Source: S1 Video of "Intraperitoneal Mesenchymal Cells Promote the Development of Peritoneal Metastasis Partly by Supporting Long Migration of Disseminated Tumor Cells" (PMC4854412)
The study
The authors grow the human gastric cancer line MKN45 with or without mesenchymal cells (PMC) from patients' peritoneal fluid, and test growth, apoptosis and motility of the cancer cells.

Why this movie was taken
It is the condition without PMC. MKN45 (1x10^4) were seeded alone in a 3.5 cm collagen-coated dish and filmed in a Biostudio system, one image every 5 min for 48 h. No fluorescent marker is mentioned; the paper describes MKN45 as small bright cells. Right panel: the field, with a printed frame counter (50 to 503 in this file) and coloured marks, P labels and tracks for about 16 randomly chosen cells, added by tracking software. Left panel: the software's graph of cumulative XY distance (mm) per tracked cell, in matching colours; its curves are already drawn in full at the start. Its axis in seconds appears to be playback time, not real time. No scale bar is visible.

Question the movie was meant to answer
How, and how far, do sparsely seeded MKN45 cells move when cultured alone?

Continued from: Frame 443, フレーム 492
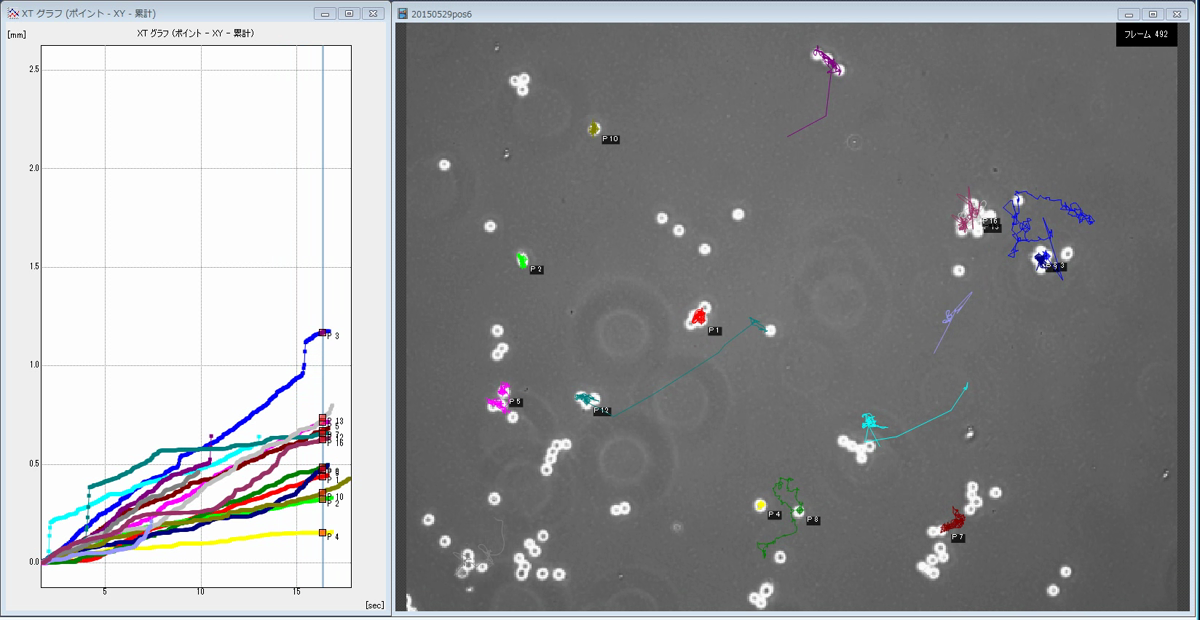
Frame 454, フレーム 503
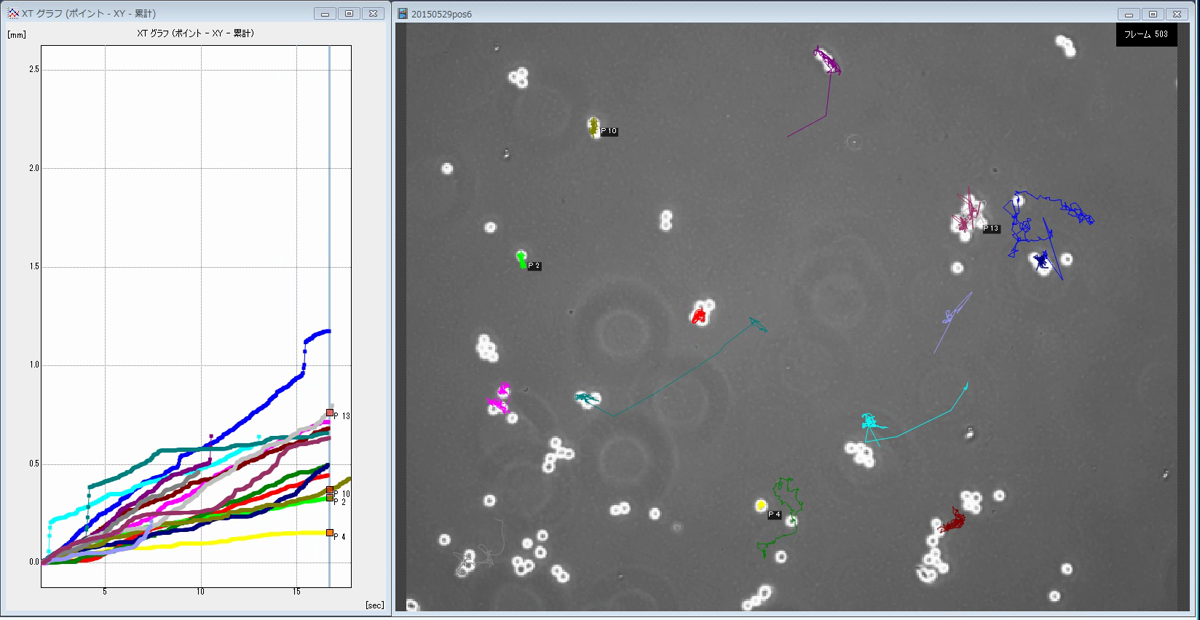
The MKN45 cells end mostly as they began, rounded, weakly gripping collagen and rearranged mainly by passive carriage and mutual contact, but they are far more numerous: about 35 at the start and over 90 now. In these last 55 min, the trio between P2 and P5 packs tighter and gains at least one cell while loose cells pass beside it. A chain of several cells appears below P7 within about 10 min, then holds. Both point to capture rather than division. Two singles above P1 close into a doublet while others leave. The chain below P12 folds into a branched cluster and P1's companions swing, so contacts keep slipping without releasing.

Many labels vanish at the end, but P1, P5 and P12 are still in place, so tracking stopped there without detachment.

Most final paths lie between about 0.15 and 0.75 mm over some 38 h. P3's 1.2 mm includes its doubtful jump. As these sums include jitter and passive drift, crawling itself must be slower still. P8's trail is the best record of it: a loop of small steps near P4, with about 55 µm covered in the last 8 h. Sustained migration is therefore rare and slow rather than absent.

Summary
MKN45 cells alone on collagen divided, jiggled and exchanged places, but hardly crawled. From frame 50 (about 4 h, if counting began with filming) to frame 503 (about 42 h) most stayed round, with no lamella visible at this magnification. A few spread: P8's daughters (frames 107 to 149), and P3, which became a 25 to 30 µm spindle (about 217 to 253), advanced about 40 µm, rounded up and divided. Elsewhere integrin grip was probably too weak to turn actin-myosin force into traction.

P1, P2, P4 and P10 kept their sites. Most tracked losses or jumps came at a doubling, probably division: P6 (frames 58 to 62, and 390 to 392), P12 (119 to 121), P15 (224, two-lobed as it left) and P11 (313 to 316). A giant cell split in three at 209 and was gone 5 min later. P14 (297) left without clear doubling, and P8, P3 and P1 divided without leaving. Loose cells crossed on one heading throughout, at about 0.15 mm per 10 min, faster near the end.

Cells in view rose from about 35 to over 90. Division contributed, but arrival and capture did too, and cells also left. Contacts pivoted, broke and re-formed, so clusters did not become cohesive sheets.

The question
The movie answers this partly. Alone, MKN45 cells mostly wobble around fixed sites and occasionally jump passively. Most cumulative paths end between 0.15 and 0.75 mm over some 38 h, about 4 to 20 µm per hour including jitter and drift. Net displacement is often about a cell diameter, as P1, P2, P4 and P10 show. Slow active motility is likely in a few: P8 crept about 50 µm in 6 h between frames 254 and 327, against the drift. P3 reaches 1.2 mm, but its abrupt step between 457 and 476 is doubtful. Missing protrusion detail and uncertain identities limit this. One condition cannot show what PMC change.

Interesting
First, detachment clusters at division. Cells dismantle integrin adhesions for mitosis (PMC6122981), and mitotic cells hold matrix less and neighbours more strongly (PMC10104879), which would explain sisters leaving as doublets. In a weakly adherent line this could shed cells in pairs. Confidence is moderate: doublings are inferred from shape, and a collision could mimic some. A chromatin and midbody marker, mitotic arrest, and detachment rates per division would test it.

Second, passing cells share one heading while neighbours stay put. Medium flow or rolling on a slightly tilted dish could do this. Loose cells in the paper's other movie take a different heading, so a fixed imaging artefact is unlikely. I am confident of passive transport, less of its source. Inert beads, a levelled sealed chamber and calibrated shear would separate these.

Third, doublets stay joined in transit while larger clusters often shed cells, though one clump crossed whole. MKN45 shows aberrant E-cadherin and poor cell-cell contact in other work (PMC2362351), so sisters may rely on an unfinished midbody. My confidence is low to moderate. Lineage tracing, cadherin imaging and E-cadherin restoration would help.

